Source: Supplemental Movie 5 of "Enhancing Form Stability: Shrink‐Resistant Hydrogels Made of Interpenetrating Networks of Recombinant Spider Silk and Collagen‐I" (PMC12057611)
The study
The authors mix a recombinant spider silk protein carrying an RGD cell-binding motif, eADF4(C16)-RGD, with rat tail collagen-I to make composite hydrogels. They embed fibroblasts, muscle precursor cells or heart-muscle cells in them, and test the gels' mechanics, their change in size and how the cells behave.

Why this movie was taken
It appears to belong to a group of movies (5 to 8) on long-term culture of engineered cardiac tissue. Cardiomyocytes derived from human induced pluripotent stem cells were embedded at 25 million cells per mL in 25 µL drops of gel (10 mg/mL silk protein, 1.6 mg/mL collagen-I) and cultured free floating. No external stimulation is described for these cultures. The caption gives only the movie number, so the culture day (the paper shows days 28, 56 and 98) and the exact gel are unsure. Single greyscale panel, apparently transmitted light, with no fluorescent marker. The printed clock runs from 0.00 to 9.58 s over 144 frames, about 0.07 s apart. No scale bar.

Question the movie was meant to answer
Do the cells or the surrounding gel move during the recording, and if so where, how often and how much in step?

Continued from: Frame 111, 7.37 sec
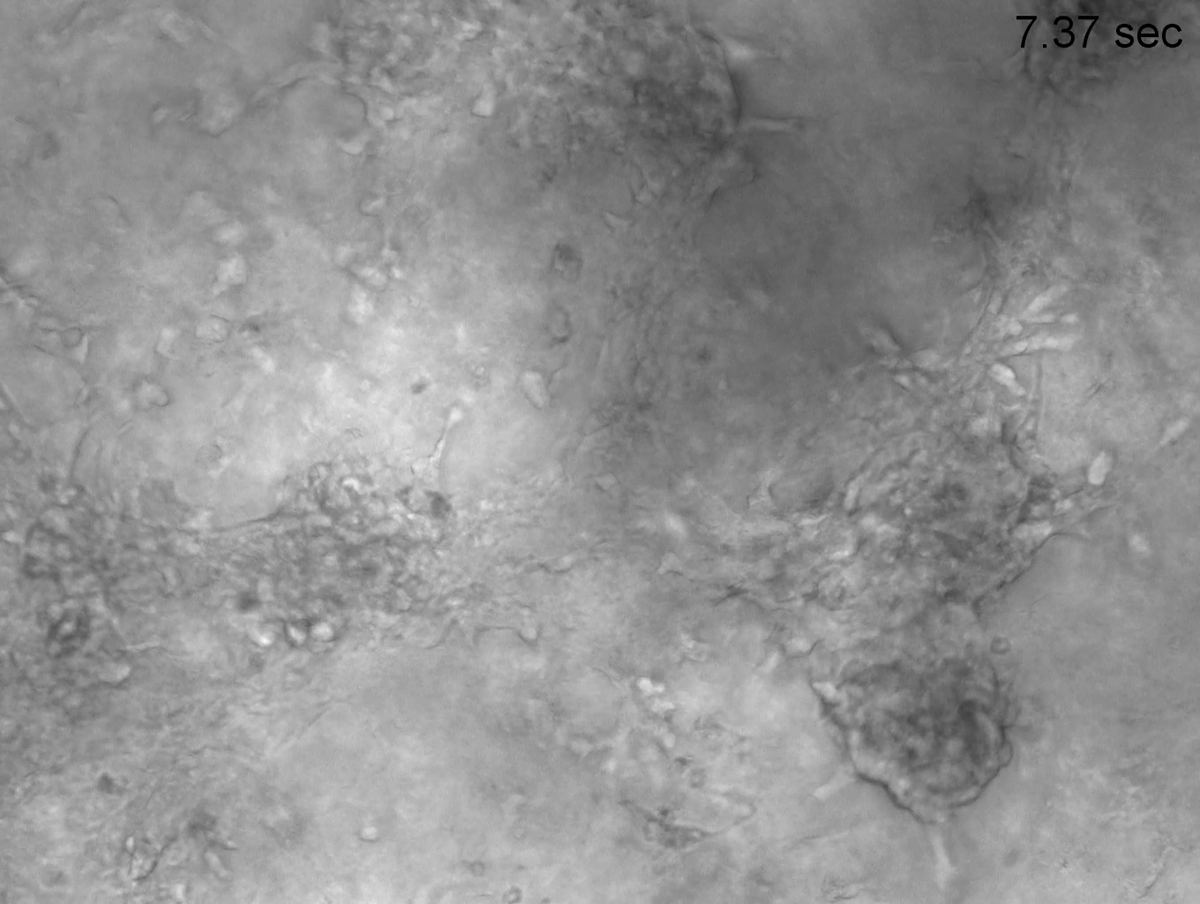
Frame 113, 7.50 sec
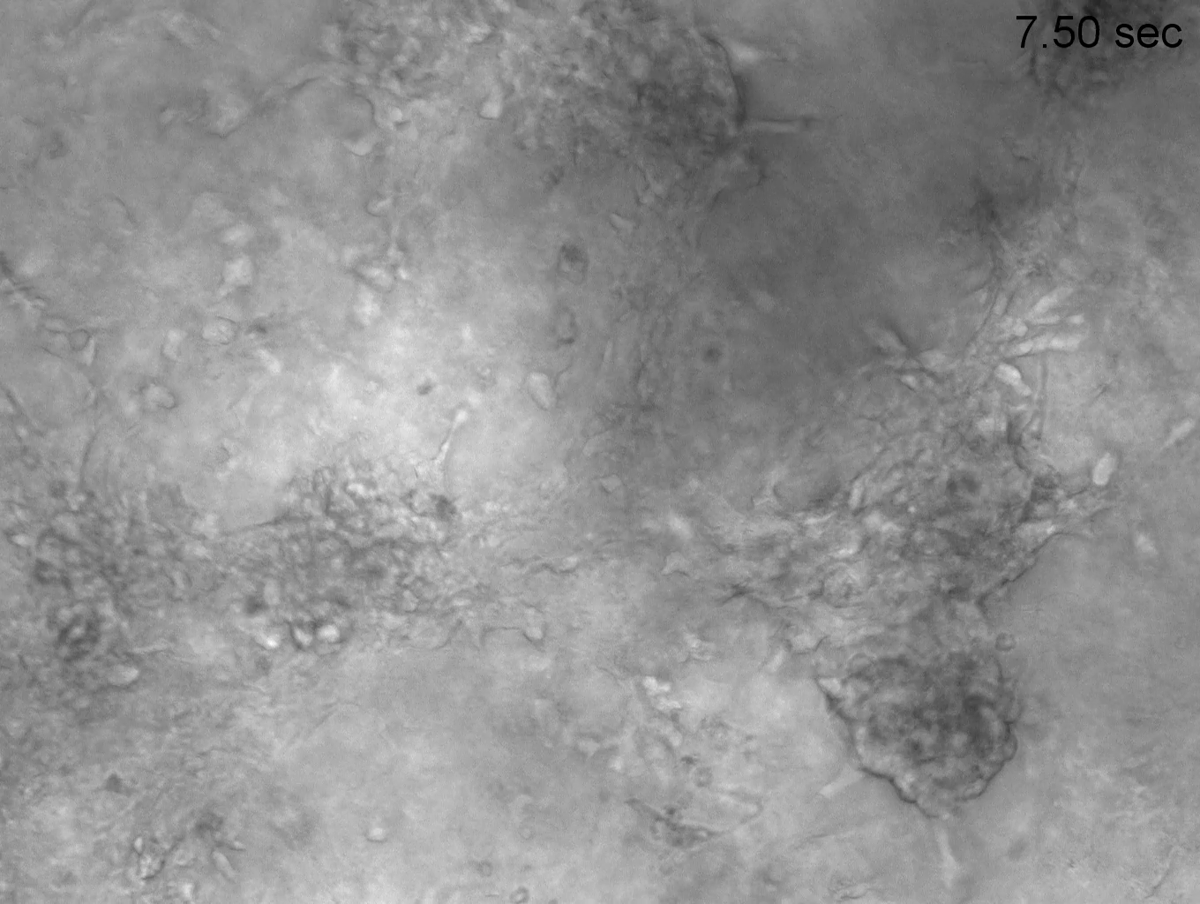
The third contraction is strengthening, with local shortening and transport of the whole tissue occurring together. The compact aggregate's free border keeps approaching the larger cell mass, by another tenth or so of a cell width relative to it, and leaves more of the anchoring process exposed. Its interior keeps changing, probably as cells tilt or move through the focal plane.

Clusters, isolated cells and gel slide sideways together at a steady pace. The outermost of the clusters opposite travels about twice as far as the aggregate and its neighbours and has now lost about a tenth of its area, while the gel between the groups narrows.

Since every cluster is still condensing, this slide belongs to contraction, not recoil. Myosin in these cells is probably still loading the silk-collagen network. Isolated cells are displaced without obvious shortening of their own, in keeping with passive transport.

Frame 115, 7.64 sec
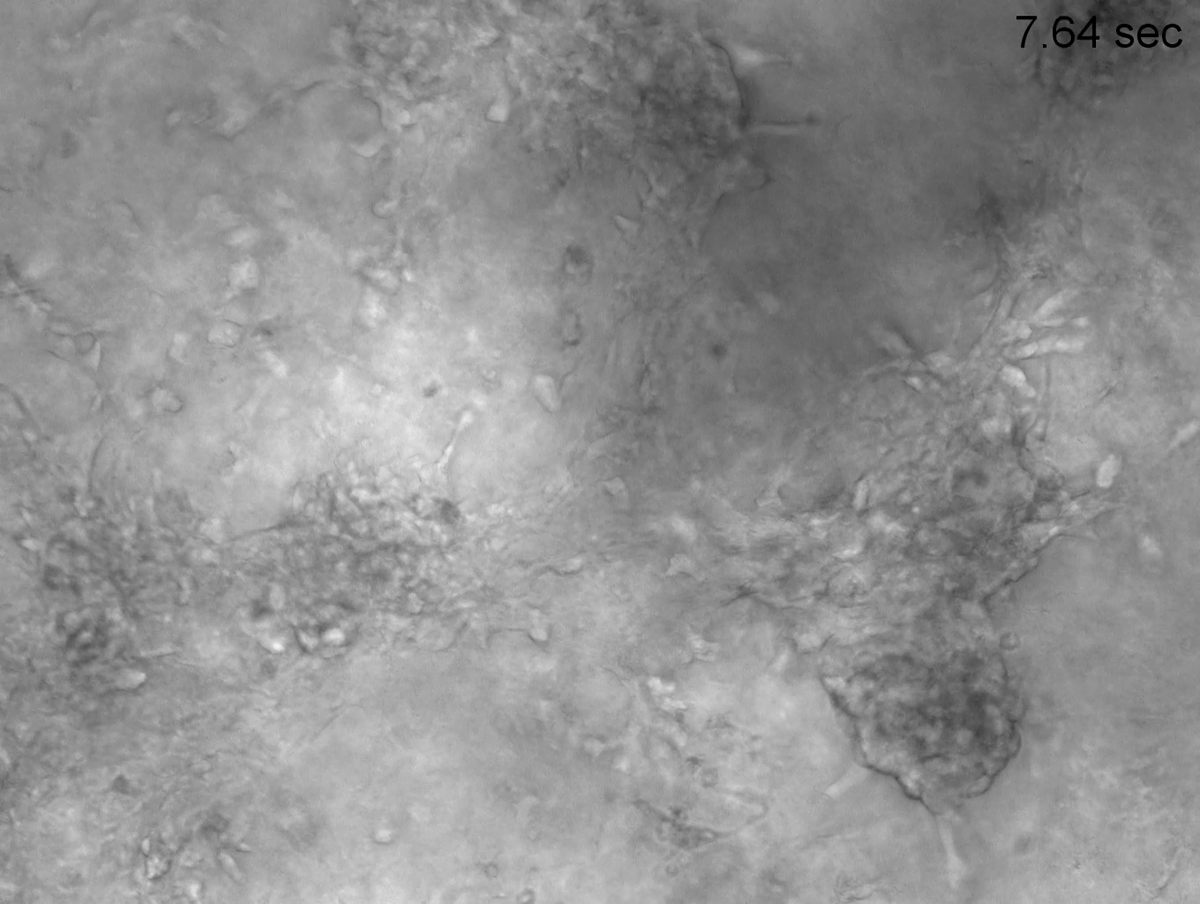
The tissue is still shortening in its third contraction. The compact aggregate moves farther toward the larger cell mass while it shifts sideways, and the neck of cells between them loses more area. About 0.5 s after onset, cross-bridges are therefore probably still cycling; the tissue is not simply holding a fixed shortened state.

Clusters and isolated cells continue the same slide over both steps of this interval. The outermost of the clusters opposite travels roughly one and a half to two times as far as the aggregate and the larger mass, and also shifts slightly in the direction of the aggregate's free end. The groups converge, and the cells between them are squeezed together while gel along some cluster edges is stretched.

This graded movement argues against drift alone and fits several clusters pulling on one compliant network. Slow lengthening of the gel under load, or fluid drag, may be why the shortening takes this long to reach its peak.

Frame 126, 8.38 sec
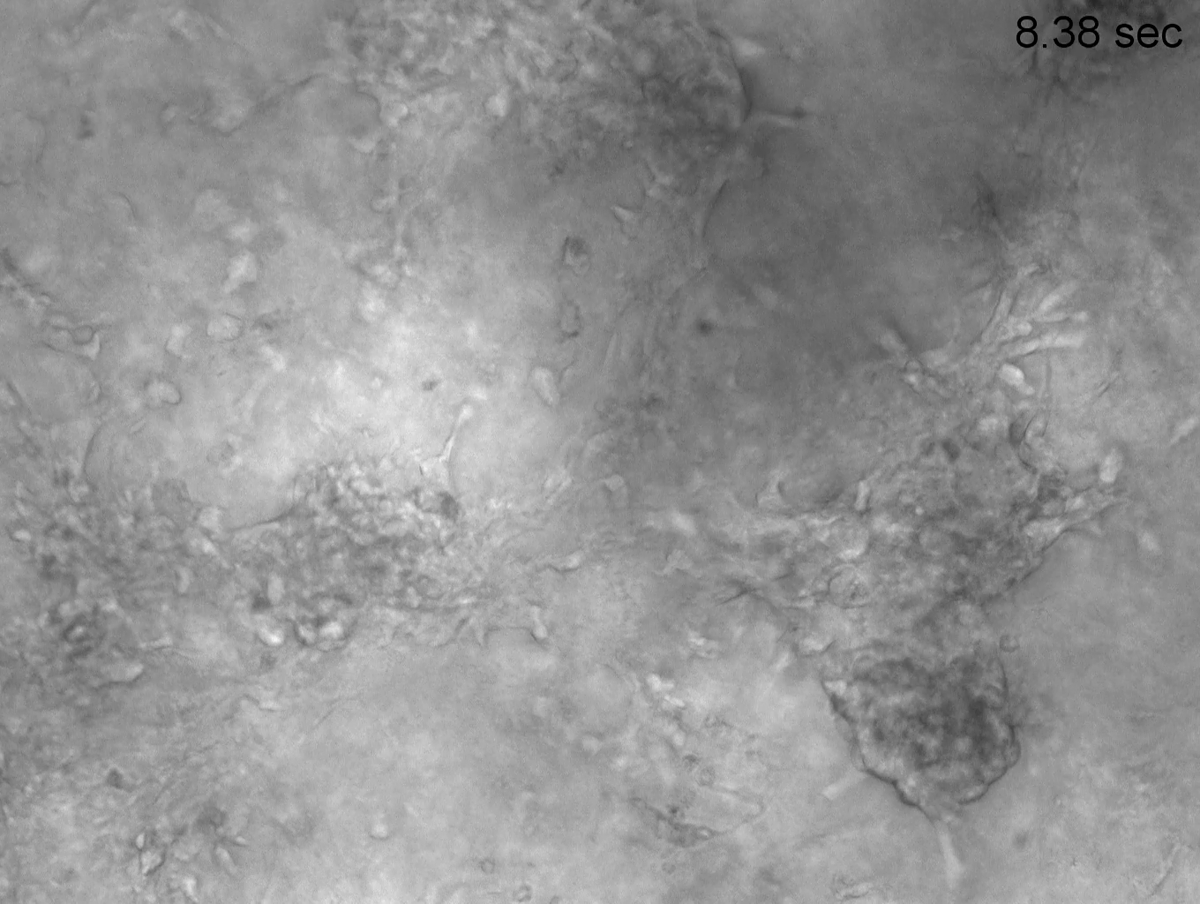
The tissue completes its third contraction and starts to relax. The compact aggregate and the clusters opposite keep converging until about 7.9 s, roughly 0.8 s after onset as in the earlier beats. They turn around by about 8.0 s and move back quickly from about 8.1 s.

By 8.38 s the clusters opposite have regained more than half of their lost area and have slid well back along their outward path. The aggregate's free border has moved away from the larger cell mass and the gel beside it has followed, but the aggregate still keeps much of its compression. The clusters opposite thus release slightly first for a third time.

A reversal that differs from place to place cannot be uniform drift. Recoil fits: calcium is probably falling, cross-bridges detaching and strained silk-collagen returning the cells. A third repetition of shortening, turnaround and return makes each cycle one contraction followed by one relaxation.

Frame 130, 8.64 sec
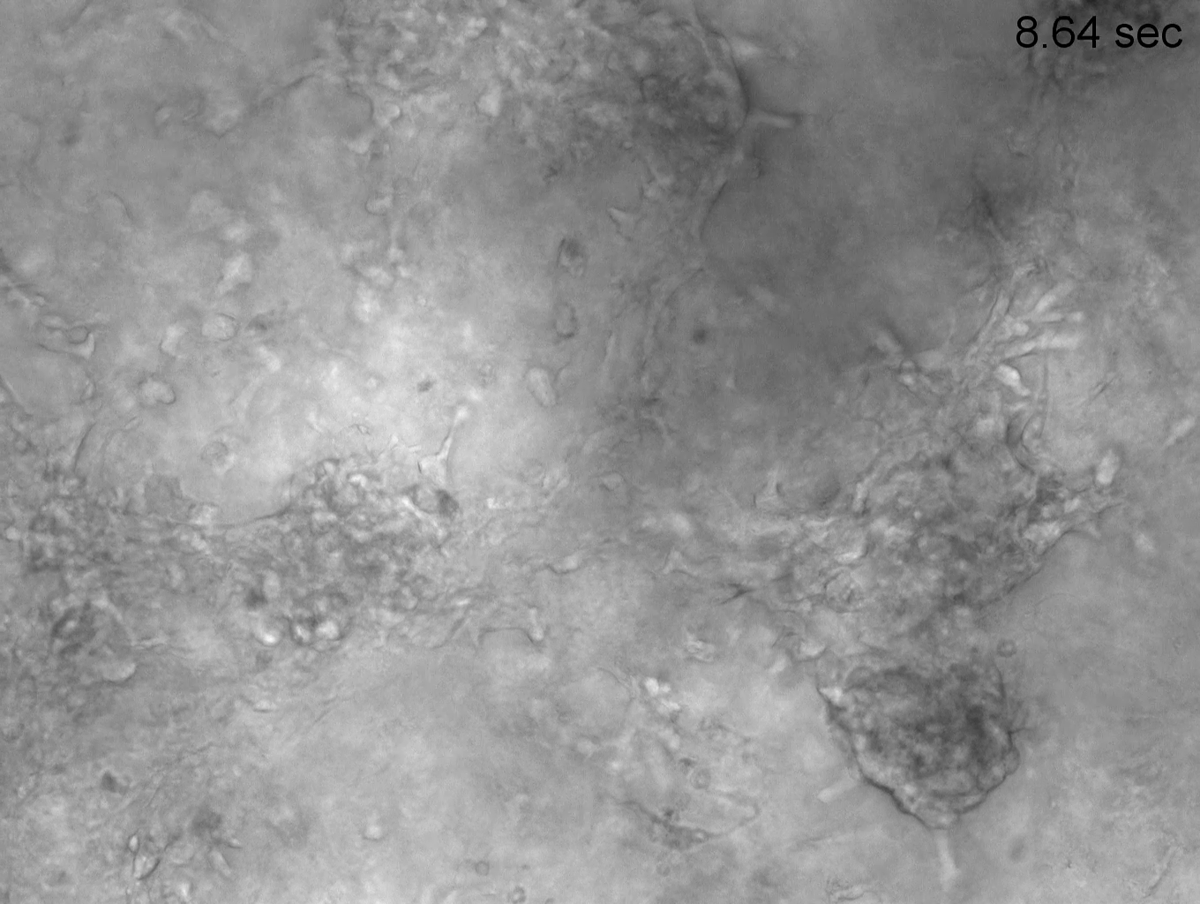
The tissue continues relaxing from its third contraction. The compact aggregate moves clearly back from the larger cell mass, again covering part of the anchoring process, while its upper margin and internal texture become sharper as cells probably tilt back through the focal plane. The neck joining it to the mass regains most of its area.

Isolated cells, gel and the clusters opposite slide back at the same time and more slowly with each step. Local area recovers faster than position: by 8.64 s the clusters opposite have lost most of their shortening, yet the whole tissue is still displaced by about a quarter of a cell width. Myosin is probably releasing as calcium falls, while the loaded silk-collagen network returns more slowly because of viscous drag.

This matches the returns near 2.0 and 5.0 s in direction, speed and order. If relaxation continues as before, the aggregate should stay extended while the common displacement fades over about another second.

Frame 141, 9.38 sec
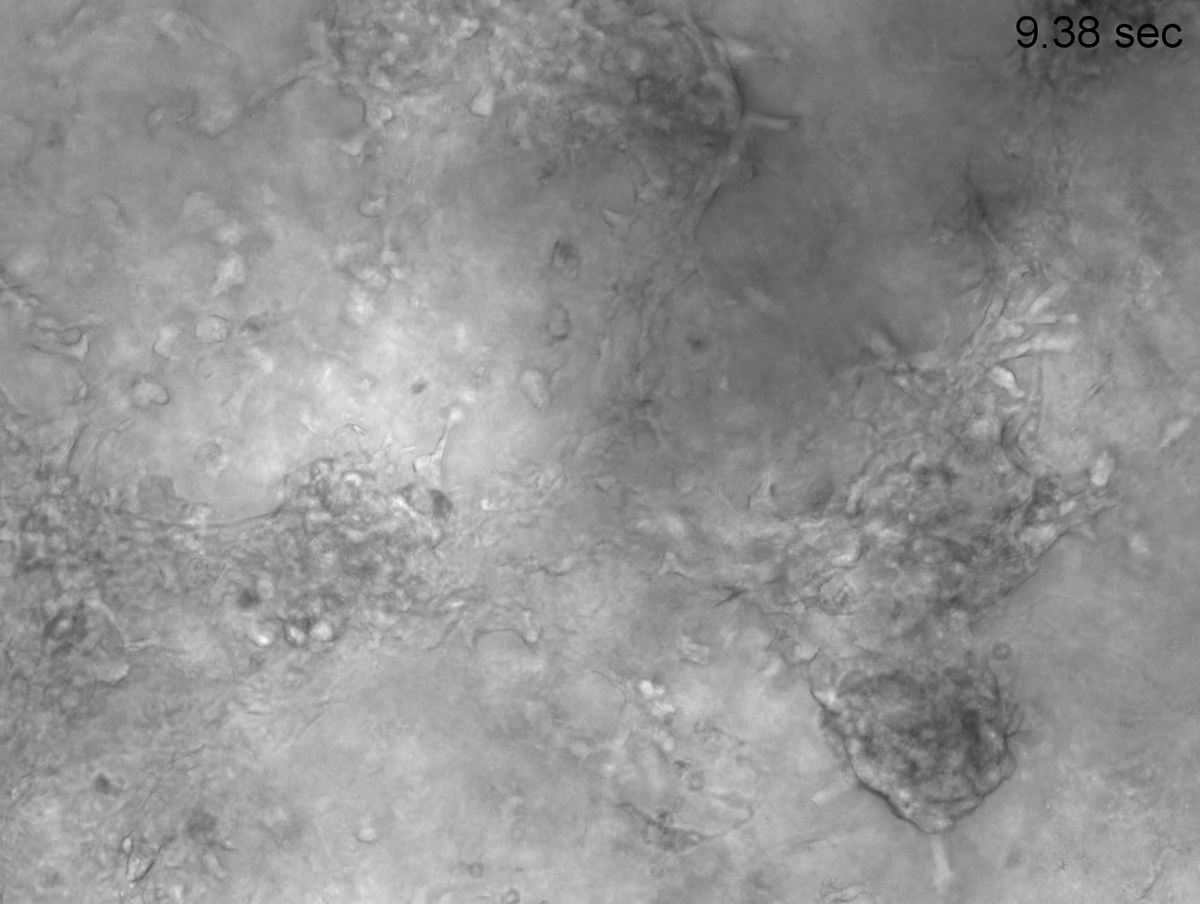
The tissue finishes relaxing from its third contraction. The compact aggregate stays extended: its free border settles only slightly farther from the larger cell mass, with no renewed approach. Clusters, isolated cells and gel creep back together by similar amounts, fastest before about 8.9 s and then ever more slowly. This fading, nearly uniform movement fits strain dissipating in the silk-collagen network after cross-bridges release, though drift of the construct could add to it.

The tissue has now contracted three times without pacing. Intervals of about 3.0 and 3.5 s correspond to roughly 17 to 20 beats per minute. In each beat separate clusters began shortening within about 0.15 s of one another and released within about 0.3 s, so they work nearly in step but not simultaneously. Whether gap junctions or the gel synchronise them remains untested here.

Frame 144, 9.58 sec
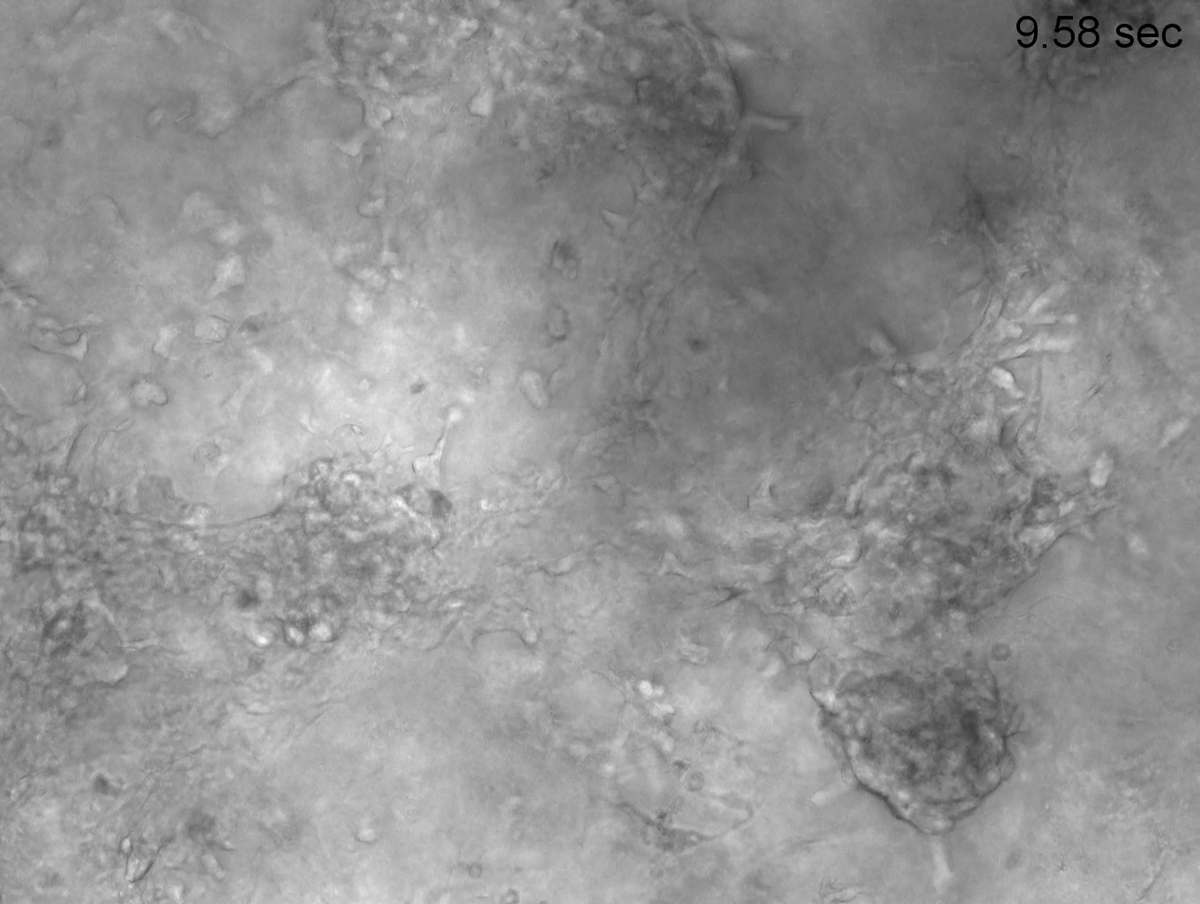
The tissue is almost at rest for the final 0.2 s. Clusters, isolated cells, gel and the compact aggregate still creep together by a few hundredths of a cell width, which continues the slow tail of the third relaxation. No cluster loses area, and the aggregate's distance from the larger cell mass does not change appreciably. Cross-bridges have probably released, and the silk-collagen network is nearly back to mechanical balance.

The absence of a fourth contraction fits the earlier intervals of 3.0 to 3.5 s, which would place the next onset at about 10.1 to 10.7 s, after the recording ends. Membranes may be depolarizing toward threshold during this pause, but that is not visible.

Overall, the movie supports slow, unpaced beating in which several clusters shorten nearly together and the gel carries isolated cells along. Three beats are too few to judge regularity, and calcium or voltage imaging would be needed to tell electrical coupling from mechanical pulling.

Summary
Human stem-cell-derived cardiomyocytes in this silk-collagen gel form dense clusters that contract without pacing and pull on a compliant matrix. Firing is known to raise calcium and let myosin shorten sarcomeres; neither was visible here. The tissue contracted three times, from about 0.65, 3.65 and 7.15 s. Each time, the larger cell mass, the clusters opposite and the neck beside the compact aggregate lost visible area for about 0.8 s, peaking near 1.4, 4.4 and 7.9 s. At the peak the most active regions had lost about 10 to 17%, some of which may be tilting in depth. The compact aggregate lost only about 6% and was mainly towed toward the mass. After a brief turnaround, cells and gel reversed along their outward path, fast from about 1.7, 4.7 and 8.1 s, and then crept home over a further second or more. At 9.58 s the cells and aggregate border lie within a few hundredths of a cell width of where they were at 0.00 s. The displacement was therefore essentially reversible, as expected of elastic recoil, and net drift explains little of it.

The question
The movie answers clearly that both cells and gel move. Shortening is strongest in the clusters opposite, the larger mass and its neck to the aggregate. Isolated cells are carried by about two thirds of a cell width and the outermost cluster by about one; gel beside some clusters stretches by a few percent. Intervals of 3.0 and 3.5 s give about 17 to 20 beats per minute, but three beats only partly answer how regular this is. Separate clusters start within about 0.15 s of each other, so they are nearly in step. The movie does not show whether electrical conduction or mechanical pulling links them, or where excitation begins.

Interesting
1. Shortening takes about 0.8 s and stays above half its peak for about 0.9 s. Stem-cell-derived cardiomyocyte clusters in another hydrogel contracted in roughly 0.1 to 0.2 s, and cooling slowed their rate and lengthened relaxation [PMC10643565]; the methods differ, so the comparison is rough. Long action potentials, slow calcium removal, a viscous load or a cool sample could explain it. I am confident of the timing, not its cause. Simultaneous voltage, calcium and motion imaging at controlled temperature would test it.

2. Release is ordered the same way in all three beats: one side cluster and the clusters opposite recover first, then the neck, and the compact aggregate last, about 0.3 s behind. Conduction delay, different calcium handling or a thicker, slower aggregate could cause this. Mechanical communication between beating aggregates has been proposed elsewhere [PMC8313529]. The order is fairly certain in this focal plane. Calcium mapping with and without a gap-junction blocker, plus three-dimensional bead tracking, would separate these.

3. Embedded cells return to their starting places, but a small dark body in the cell-poor area between clusters does not. It is displaced a little more after each beat and ends about half a cell width away, still creeping. It may be a dead cell or particle loose in a pore or the surrounding medium, moved by beating-driven fluid. I am unsure, because its depth is unknown. Tracer particles, a viability dye and contraction block with blebbistatin would test this.

